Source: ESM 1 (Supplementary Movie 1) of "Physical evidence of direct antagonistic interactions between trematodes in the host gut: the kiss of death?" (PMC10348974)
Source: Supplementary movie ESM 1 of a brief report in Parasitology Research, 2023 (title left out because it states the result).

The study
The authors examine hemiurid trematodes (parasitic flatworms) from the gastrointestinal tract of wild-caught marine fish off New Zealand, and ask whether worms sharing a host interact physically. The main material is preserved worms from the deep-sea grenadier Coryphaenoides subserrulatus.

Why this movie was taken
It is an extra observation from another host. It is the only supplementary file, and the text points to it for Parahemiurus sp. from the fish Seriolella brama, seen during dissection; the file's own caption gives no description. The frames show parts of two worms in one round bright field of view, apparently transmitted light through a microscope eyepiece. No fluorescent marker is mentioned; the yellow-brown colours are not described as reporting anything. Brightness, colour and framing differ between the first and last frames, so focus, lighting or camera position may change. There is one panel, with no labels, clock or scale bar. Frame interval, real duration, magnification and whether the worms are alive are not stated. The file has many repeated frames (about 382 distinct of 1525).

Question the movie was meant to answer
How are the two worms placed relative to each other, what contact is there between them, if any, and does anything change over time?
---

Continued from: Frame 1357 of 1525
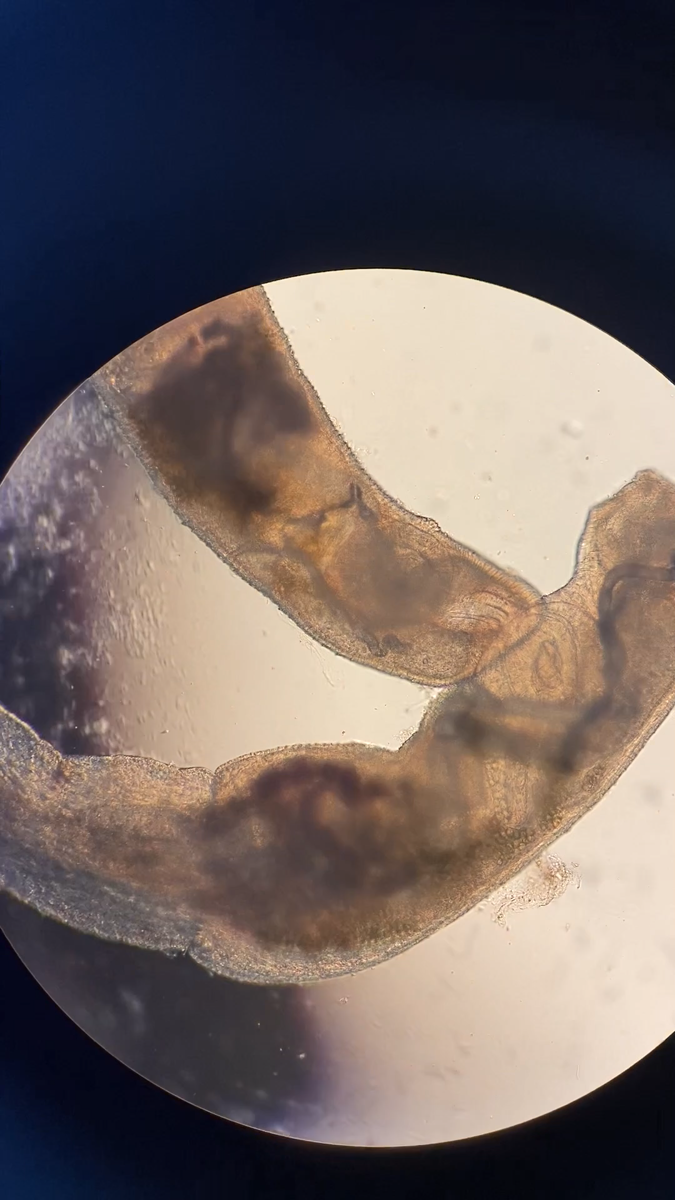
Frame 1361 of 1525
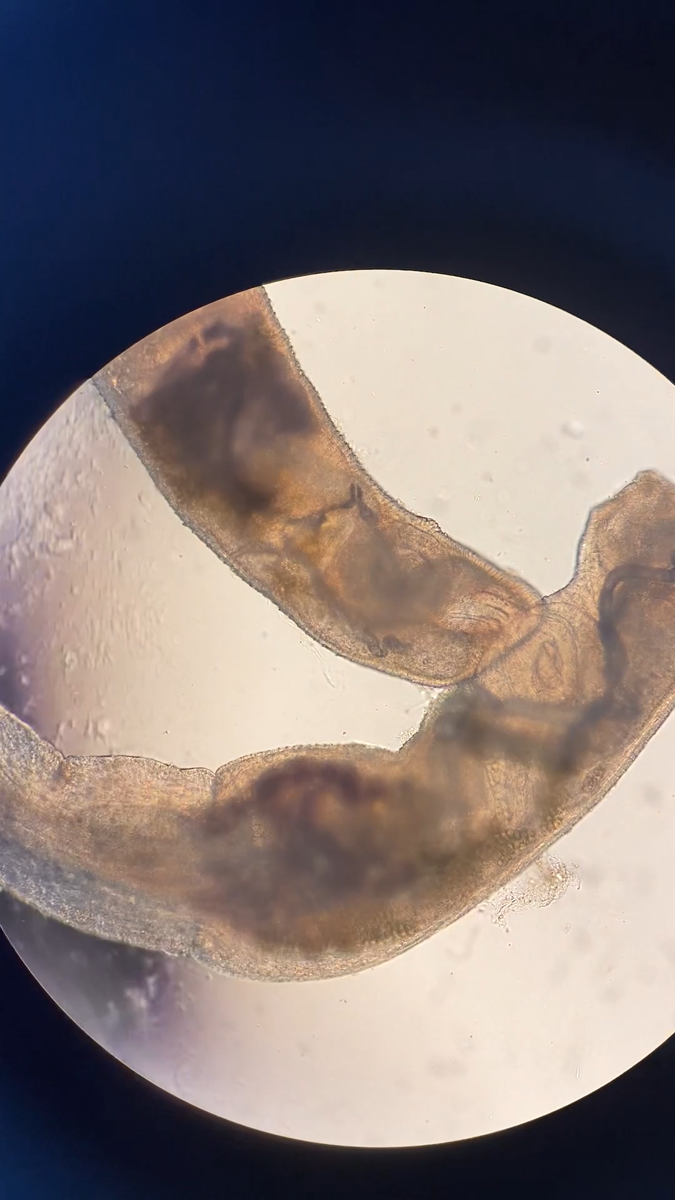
Both worms hold posture, so their muscles are probably just maintaining tone between contractions. The upper worm's tip stays against the lower worm's forebody, and the forked line, terminal sucker, sinuous cord and facing oval loop keep their places. Nothing pulls across the contact, so a sucker grip and passive overlap remain equally compatible with this pause.

The ecsoma also neither extends nor withdraws: its junction stays put, with the inner notch and faint joining line intact. The convex-side notch only looks softer because the shadow behind it has retreated. The greyish strip along that side shrinks with the shadow too, so its inner edge should not be read as a boundary between tegument and muscle, as the last note might suggest. The dense mass in front of the junction keeps its outline and darkness in both lightings, which supports real light-absorbing contents, such as eggs or gut material.

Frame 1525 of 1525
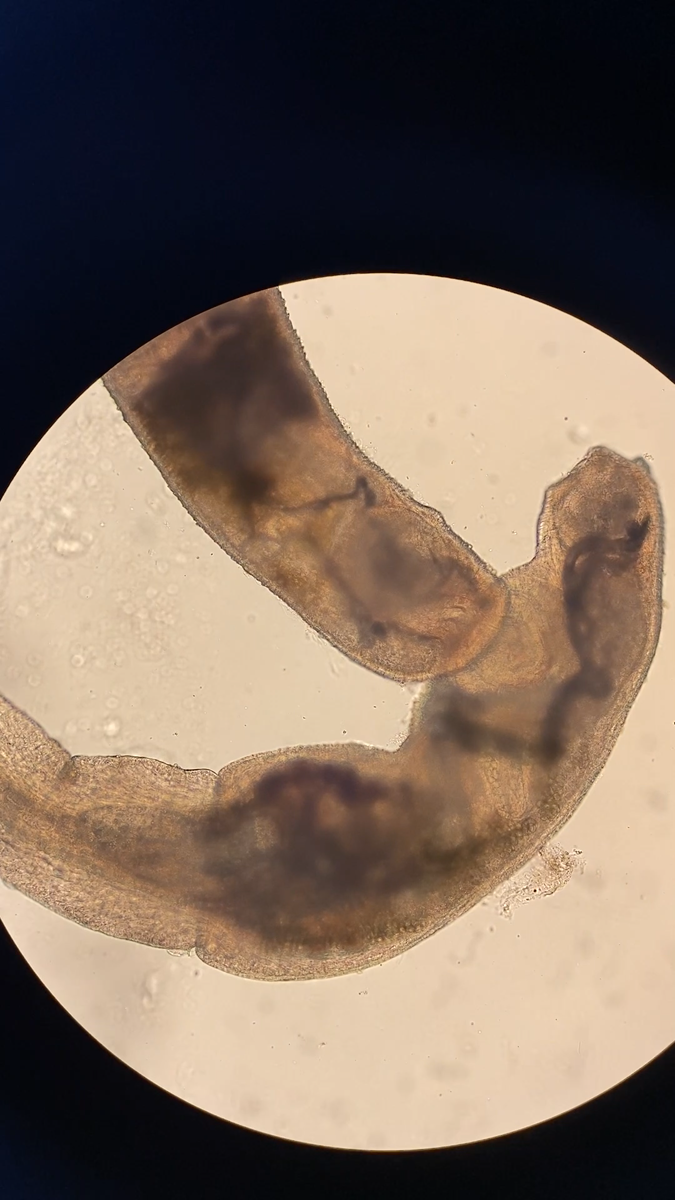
The upper worm's forebody contracts again and its neighbour comes with it, the largest joint movement of the movie. After a rest, the stretch from forked line to tip shortens by about a quarter and the tip rounds up, as longitudinal muscle would do. The lower worm's forebody swings inward over the same period by about two-thirds of its terminal sucker's width, quickly, then more slowly, and just before the end both begin to ease outward again. Its ecsoma junction barely moves and the loose material follows only a little, so this is not drift.

The tip keeps nearly the same distance from the sinuous cord's bend while both retreat. Retraction from a merely pushing contact should open a gap, so this stroke strengthens the case for a hold, probably by the lower worm's ventral sucker. Which worm leads is not resolved, since both start almost together: the lower worm could have bent by itself and squashed the tip, with friction helping.

The oval loop blurs and the tip's margin changes while the ecsoma stays equally sharp, so the contact tissue is probably shifted in depth by the pull. The movie ends with contact unbroken but no sealed rim seen.

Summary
Hemiurid flukes move by opposing longitudinal and circular body-wall muscle, and grip with a muscular ventral sucker. Here the upper worm's tapered end, probably its forebody, overlaps the concave side of the lower worm, probably at its ventral sucker. The contact persists in every frame examined (1–1525); no real time is given.

The pair makes repeated joint strokes: the upper worm's tip draws back, the lower worm's forebody swings inward, and both move out again. Nine occur, peaking near frames 127, 313, 500, 664, 814, 957, 1118, 1250 and 1505, roughly 135–190 frames apart except for a longer rest before the last. The stretch from the upper worm's forked line to its tip shortens by 6–15% in most and by about a quarter in the last. Before the stroke at 957 the upper worm's front also swells above a narrowed waist. The lower worm's hindbody behind the bend and its probable ecsoma stay nearly still throughout, so the movement is local and muscular. At least the upper worm is very likely alive.

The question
Largely answered for placement and change, partly for attachment. One worm's end lies across the concave side of the other's forebody, behind its terminal sucker (frames 1, 249, 1193), and contact is kept through every stroke. The best evidence for a hold is that both worms retreat and return together again and again, with the tip keeping roughly its place beside the lower worm's sinuous cord; a merely pushing contact should open a gap. In the strokes at 814 and 957 the tip's shortening runs slightly ahead of the lower worm's front end, and at 1250 the tip retreats farther than its neighbour moves, after which it returns to the same place. This suggests that the upper worm often pulls and that the contact has some give. Attachment by the lower worm's ventral sucker is therefore the likeliest reading. It is not proven: no sealed rim is resolved, friction could help, and most strokes start almost together, so the leader is not settled.

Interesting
1. The strokes recur fairly regularly. They could be repeated attempts by the upper worm to pull free, or ordinary rhythmic movement that the contact passes on to the neighbour. Confidence that they recur is high; their purpose is a guess. Filming single and joined worms in controlled saline, at a known frame rate, would show whether joined worms pull more often or harder.

2. Arcs in the upper tip face a loop in the lower worm (249, 1193). The loop usually blurs when the contact is drawn in, and from about frame 280 on the ecsoma's sharpness does not change with it, so the contact tissue probably shifts in depth during a pull. The arcs could be tegument folded by suction, or sucker muscle. Confidence is low. Sectioning or micro-CT of a pair fixed while joined would show a plug of tissue or a seal, and any tegument damage.

3. The contact lies behind the lower worm's terminal sucker and on the opposite side from the cord. In Parahemiurus merus a narrow terminal genital duct runs dorsal to the ventral sucker and opens beneath the oral sucker (PMC9741374). If the cord is that duct, the genital opening is probably not engaged, which argues against mating at this moment; its hook toward the convex side leaves a gut branch possible. Confidence is low to moderate. Staining whole worms would identify the cord; sections could show whether sperm had been transferred.

